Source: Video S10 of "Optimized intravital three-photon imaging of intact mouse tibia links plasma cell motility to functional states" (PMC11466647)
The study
The authors build a three-photon microscope with a high pulse-energy 1650 nm laser to film cells in the bone marrow of living, anaesthetised adult mice through the intact bone cortex, and apply it to B cells and plasma cells.

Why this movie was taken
It follows B lineage cells together with a label-free signal in the tibia marrow of a CD19:tdRFP fate-mapping mouse. Magenta is tdRFP, made by B lineage cells (B cells and plasma cells; the authors separate them by volume, plasma cells being above 500 µm³). Green is third harmonic generation (THG), which needs no dye and arises where refractive index changes, such as at lipid membranes; the title card refers to THG(hi) and THG(lo) cells. Overlap looks whitish. Single panel, 3D volume of 400 × 400 × 30 µm, one volume every 30 s for 60 min, excited at 1650 nm, 3 MHz. The clock is printed in the frames. The printed scale bar is 50 µm (the caption says 100 µm). The movie opens with a title card.

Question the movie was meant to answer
How do marrow B lineage cells, particularly plasma cells, with strong or weak THG signal behave over an hour?

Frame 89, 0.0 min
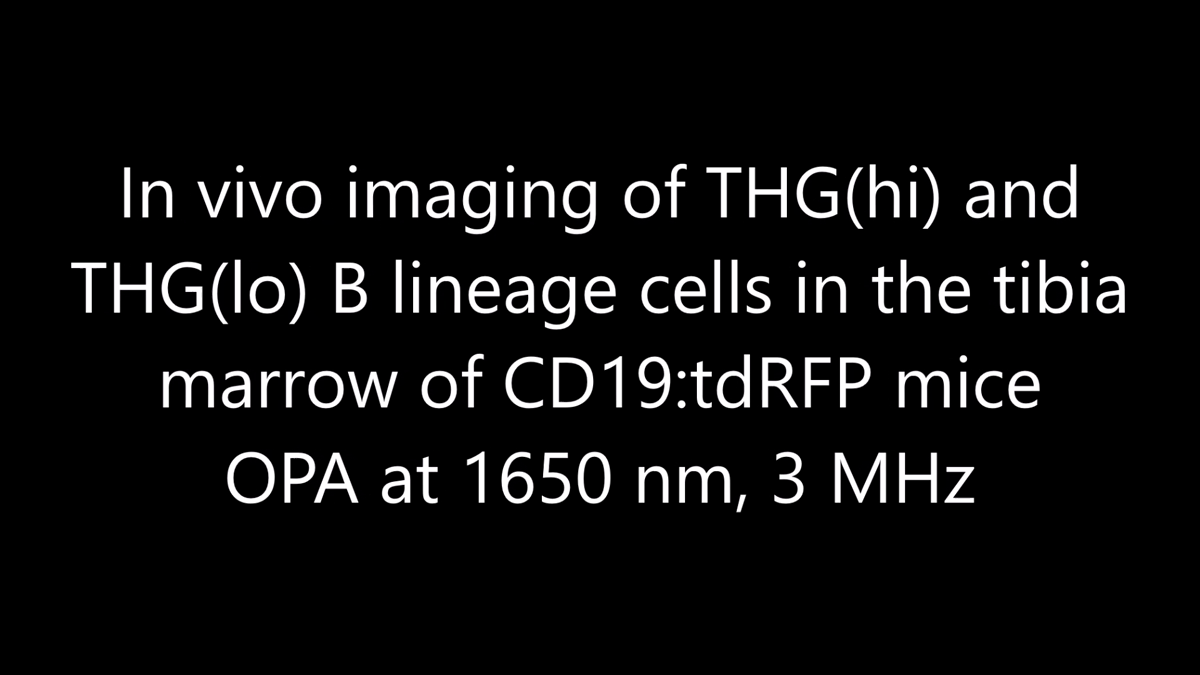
The system is the tibia marrow of a living mouse, where B cells mature or pass through and where antibody-secreting plasma cells can survive for long periods. CD19-driven recombination marks the lineage permanently, so plasma cells should keep making tdRFP even after they lower CD19 itself. The reporter therefore shows ancestry, and cell volume must separate large plasma cells from smaller B cells. Other work shows that CXCL12-producing stromal cells attract and help hold plasma cells, while adhesion through VCAM-1 and survival factors such as APRIL sustain them. Marrow B cells also respond to CXCL12, and many crawl or recirculate through sinusoids.

THG adds a dye-free view of internal structure. A plasma cell packs its cytoplasm with endoplasmic reticulum to fold and export antibody, and these stacked membranes could plausibly raise its THG, so THG(hi) and THG(lo) cells may differ in secretory state. That is a guess here, since THG does not identify one organelle, and granule-rich neighbours or lipid can also produce it. The hour of filming will test whether the two groups differ in movement, shape or stability of signal.

The opening frame is only the title card, so no cells are visible yet and the marrow's starting state cannot be judged.

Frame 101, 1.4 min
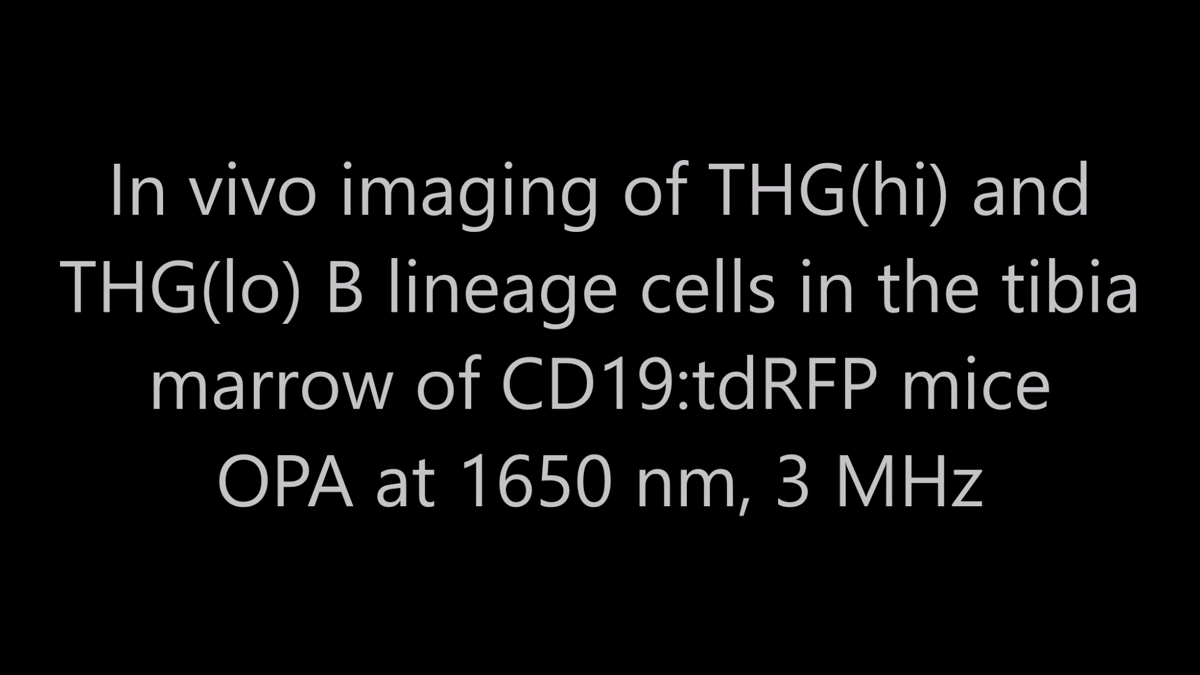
The marrow has not come into view yet: the title card is only fading out, so no B lineage cell, tdRFP or THG signal can be read, and the dimming says nothing about the tissue. The labelled minutes so far are title time rather than biological time, and the hour of cell behaviour should be counted from the printed clock once it appears.

When the cells do appear, the sampling will shape what can be concluded. With one volume every 30 s, a B cell crawling at several micrometres per minute, as reported for motile lymphocytes in other tissues, would shift by a noticeable part of its diameter within a few volumes. A plasma cell held in its niche would instead stay near its neighbours, perhaps changing shape. Because the volume is only 30 µm deep, a cell that vanishes may simply have moved out of it rather than died or entered a vessel.

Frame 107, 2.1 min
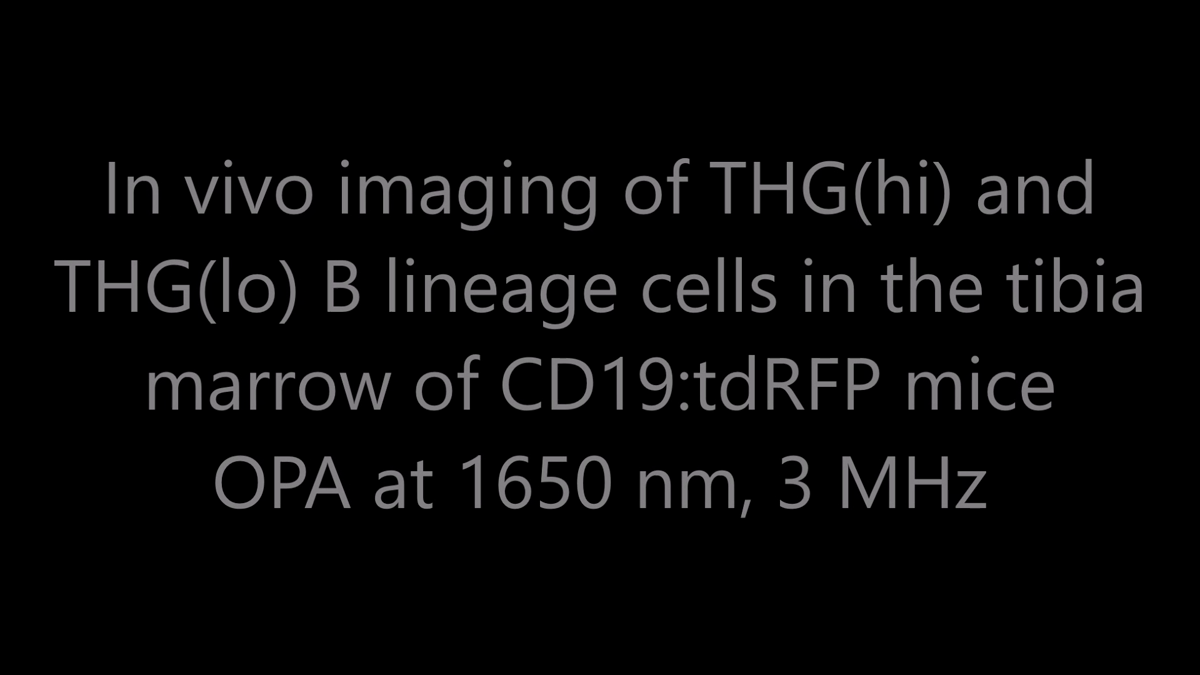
The marrow is still hidden behind the fading title card, so no B lineage cell has been seen and nothing about their movement, shape or THG can be concluded for this interval.

One point is worth settling before the cells appear: THG(hi) and THG(lo) describe cells at a given moment, not fixed lineages. THG depends on how membranes and other refractive boundaries lie within the laser focus, so a cell could change class by reorganising its endoplasmic reticulum or vesicles, but also by rotating, changing depth or pressing against a THG-bright neighbour. A lasting difference between tdRFP cells that stay in place would therefore point to a stable internal state, probably secretory load in plasma cells, whereas signal that switches within a few volumes would suggest faster membrane remodelling or a change in position.

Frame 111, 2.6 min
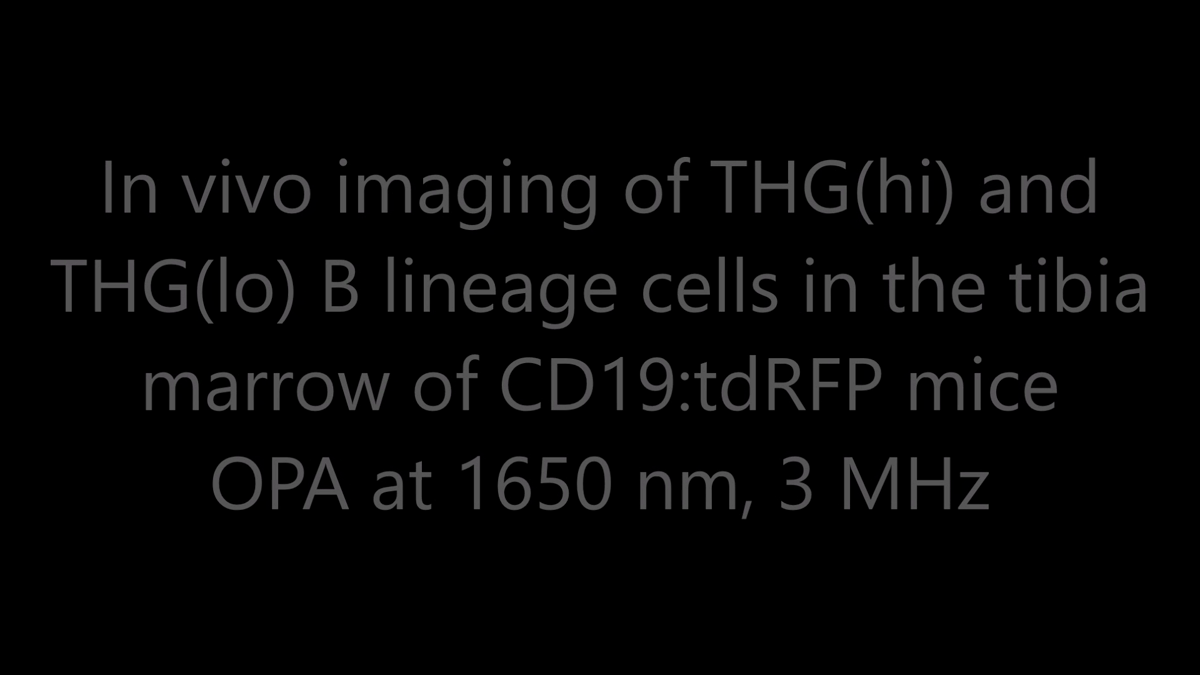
The marrow is still hidden while the title card fades further, so the B lineage cells have shown no behaviour yet, and neither tdRFP nor THG can be read.

The size rule used to identify plasma cells can be put in cellular terms meanwhile. A volume of 500 µm³ corresponds to a sphere just under 10 µm across, so a plasma cell earns its class by the cytoplasm it has built for antibody secretion. The rule can mislead in both directions: two touching B cells may be counted as one large cell, and a plasma cell cut by the edge of the 30 µm volume may look small. Comparisons of THG(hi) and THG(lo) plasma cells will therefore be safest for well-separated tdRFP cells that remain whole over many volumes.

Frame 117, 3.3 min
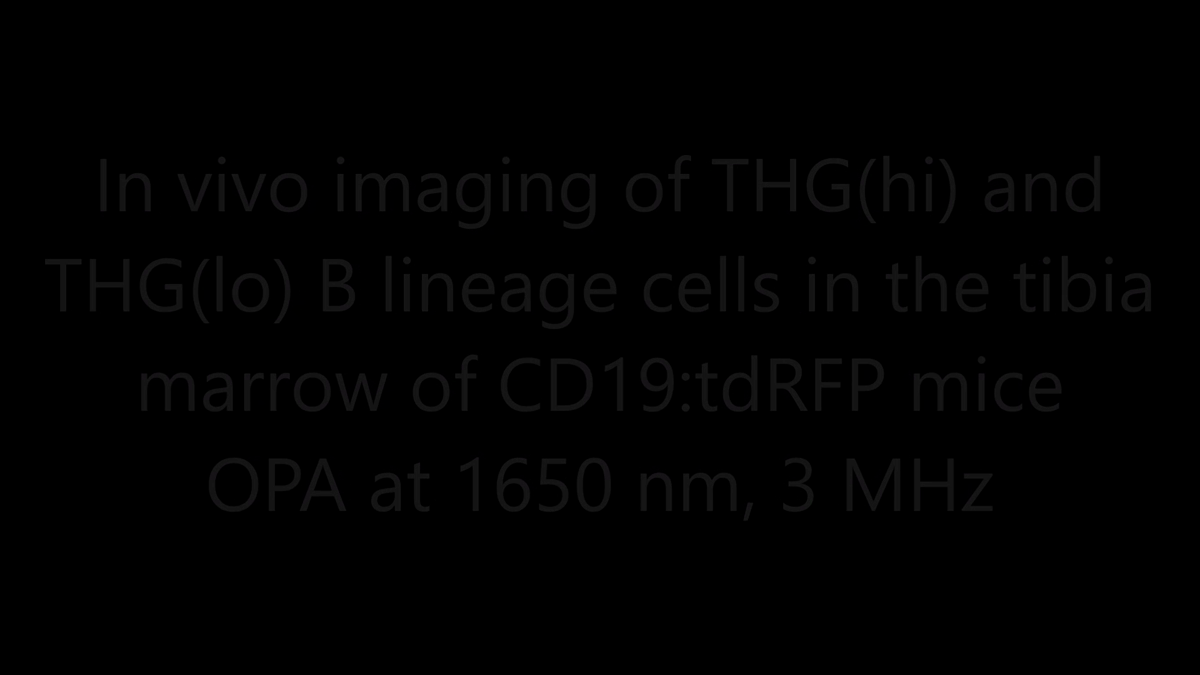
The marrow is still not visible: only the last trace of the title card remains, so the B lineage cells have shown no movement, shape change or THG difference, and the fading carries no biological information.

One more distinction will matter once they appear. Breathing, pulse and slow settling of the anaesthetised mouse can shift the whole marrow together, so a B cell or plasma cell should count as migrating only if it moves relative to its neighbours. Stationary THG-bright structures around the tdRFP cells could provide that reference. A plasma cell might also push out and retract its edges while staying in its niche, which would suggest an active actin cytoskeleton without net migration.

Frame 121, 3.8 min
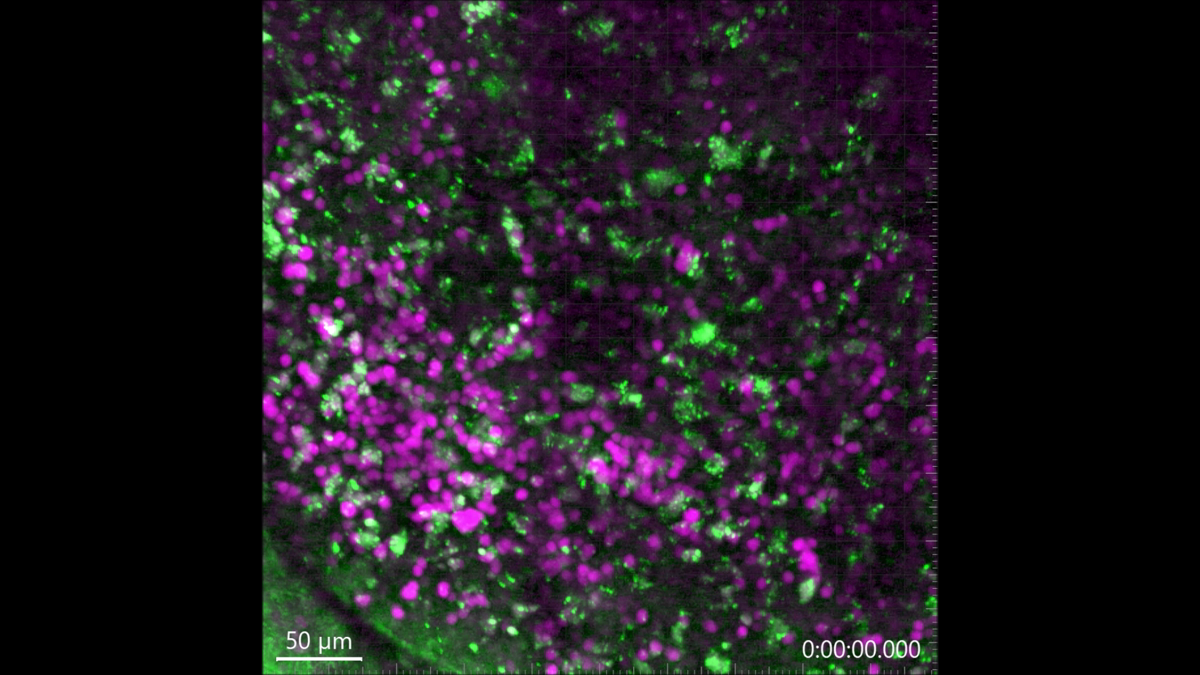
The marrow's starting state is now visible at clock zero, with B lineage cells crowded into clusters and short rows rather than spread evenly. Most tdRFP cells are round and about 6–8 µm across, as expected for small B cells, while a few are larger. One angular cell nearly 20 µm wide is a plasma cell candidate, unless it is several touching cells. The crowding may reflect local stromal niches or B cell production, although dim areas could also be vessels or poorly imaged depth.

Much of the THG comes from granular cells with little tdRFP, probably including granulocytes or macrophages, so strong THG is not specific to plasma cells. Most bright tdRFP cells look THG(lo); some show whitish overlap, which could mean internal THG or a THG-bright neighbour stacked within the 30 µm depth. The smooth THG beyond a dark curved border is probably bone at the endosteum and could provide a reference for movement.

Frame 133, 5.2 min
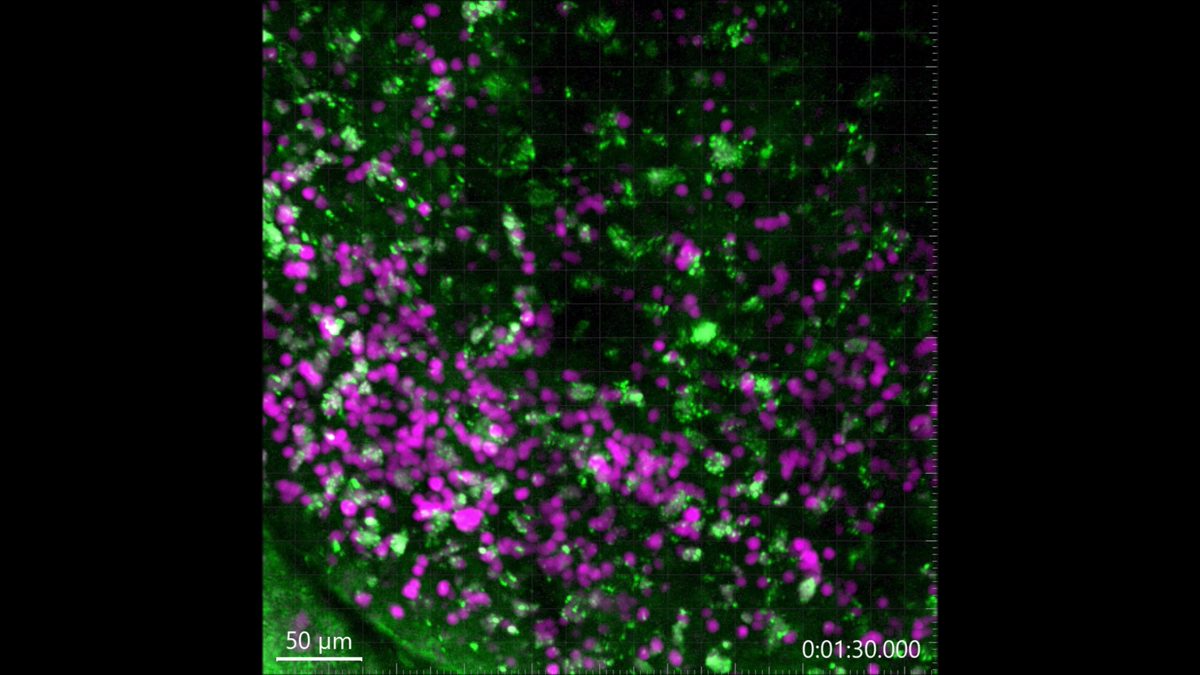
Over these first 90 s the B lineage cells largely hold their places. The large plasma cell candidate near the bone stays put, as does a short row of tdRFP cells deeper in the marrow. A tdRFP-bright cell or small cluster also keeps its contact with granular THG-bright material, which fits retention by stroma or tight packing, though 90 s is too short to exclude slow crawling. The bone edge and THG-bright cells are steady too, so there is little whole-tissue drift.

The extra tdRFP cells are not newcomers: they emerge across the marrow within one volume, too fast for division or migration, as the opening haze clears. My first view therefore underestimated B lineage cells in the sparser marrow, although the clusters near the bone remain densest. One newly clear group rings a dimmer centre, perhaps a stromal cell, macrophage or small vessel. THG patterns also persist, with no clear switch between THG(hi) and THG(lo).

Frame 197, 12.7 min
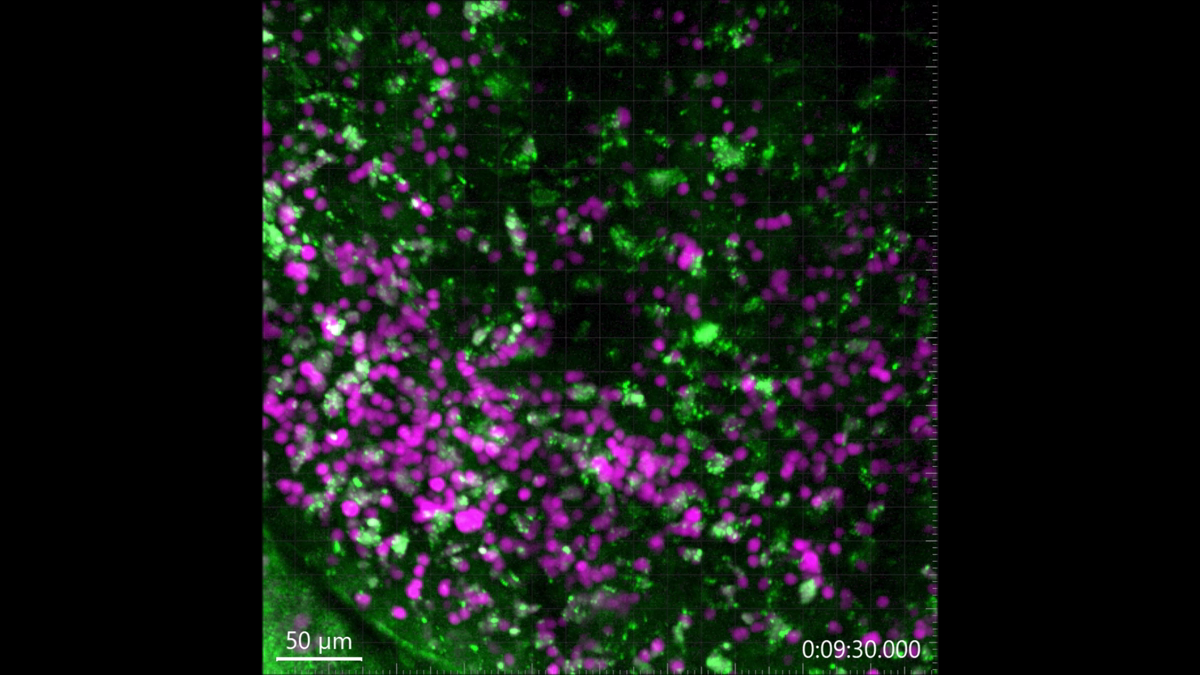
The B lineage cells now separate into two behaviours: most stay anchored while some small cells change neighbours. Over these 8 min the large plasma cell candidate near the bone remains in its niche with only slight changes in outline. The short tdRFP row deeper in the marrow also persists, as do the large THG-bright cells, with only about 1 µm of shared drift. By contrast, the ring of tdRFP cells around a dimmer centre loosens and loses its clear outline, and small cells rearrange along the edge of the dense cluster. Because nearby landmarks hold, this is probably local B cell crawling, though cells moving through the 30 µm depth could contribute.

The contrast fits firm adhesion of the large cell, perhaps through VCAM-1, and weaker attachment of some small B cells, but one candidate cannot establish a rule. The ring was therefore not a fixed niche structure. Large THG-bright patches keep their granular texture, and no tdRFP cell clearly switches THG class.

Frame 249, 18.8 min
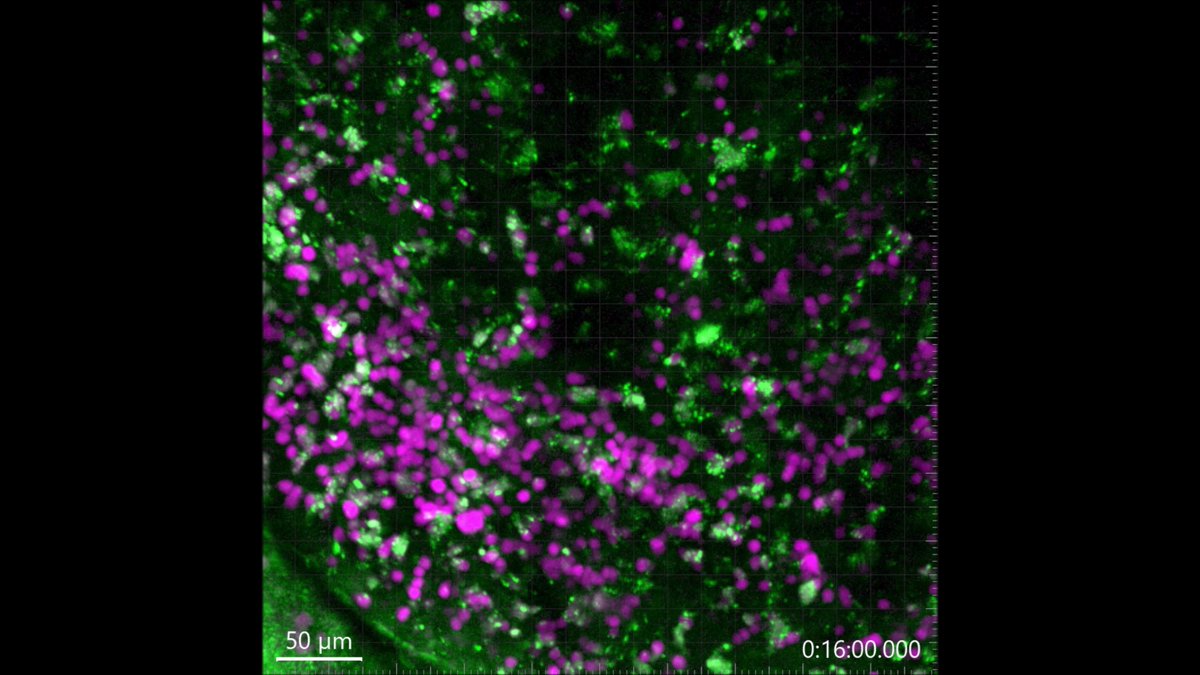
Retention dominates this 6.5 min interval: most B lineage cells, small as well as large, keep their neighbours. The plasma cell candidate near the bone stays broad and tdRFP-bright, with little THG of its own, and its centre moves less than 1 µm once tissue drift is removed. A beaded row of smaller cells along the endosteum also persists. Next to the candidate, the lobed tdRFP-positive patch on the granular THG-bright material changes: its hook-shaped arm resolves by about 15–16 min into a round cell joined to the patch only by a dimmer bridge. At least part of this patch is therefore small B cells in contact, not one branched cell. The granular material could be a supportive myeloid cell, but proximity alone cannot show survival signalling.

One small cell arrives. Beside a dim tdRFP group in the marrow, a bright round cell appears between 10.0 and 10.5 min where only faint signal had been, then creeps about 4 µm by 16 min. Arrival within one volume is too fast for reporter switch-on, so it probably moved in from a neighbouring depth. In the sparser marrow a compact group spreads into a looser row. THG-bright patches hold their positions, with no convincing THG class switch in a tdRFP cell.

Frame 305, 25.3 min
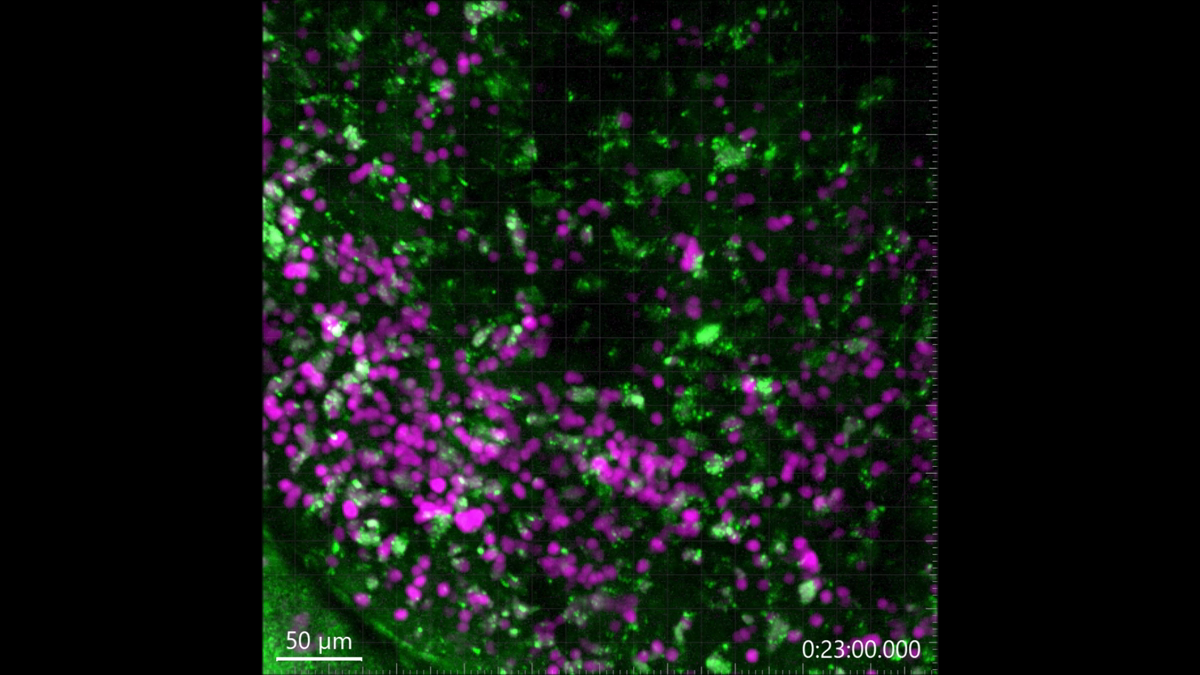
Anchoring still dominates, now across 23 min of printed time, but at least one small B lineage cell is clearly crawling. The bright round cell that appeared at 10.5 min slides about 11 µm along the edge of a dim tdRFP group in 7 min, roughly 1.6 µm per minute, while THG landmarks stay put. A steady path relative to its surroundings is real migration rather than tissue drift. In other marrow imaging, small CD19-lineage cells move with direction while large ones are rather static (PMC5735140), and this cell fits the first group.

The large plasma cell candidate near the bone keeps its place and broad, strongly tdRFP-positive body. The lobed tdRFP-positive patch beside it stays on the same granular THG-bright material; its outline flickers mainly where a small round neighbour touches it, so no protrusion of a single cell need be invoked. The beaded row along the endosteum loosens as gaps open between its cells, so its earlier persistence did not mean a fixed chain. In the sparser marrow, a few small cells shift, fade or appear, consistent with slow crawling or movement through depth. The THG-bright compact cell and larger granular patches persist, and separable tdRFP cells still show no clear THG switch.

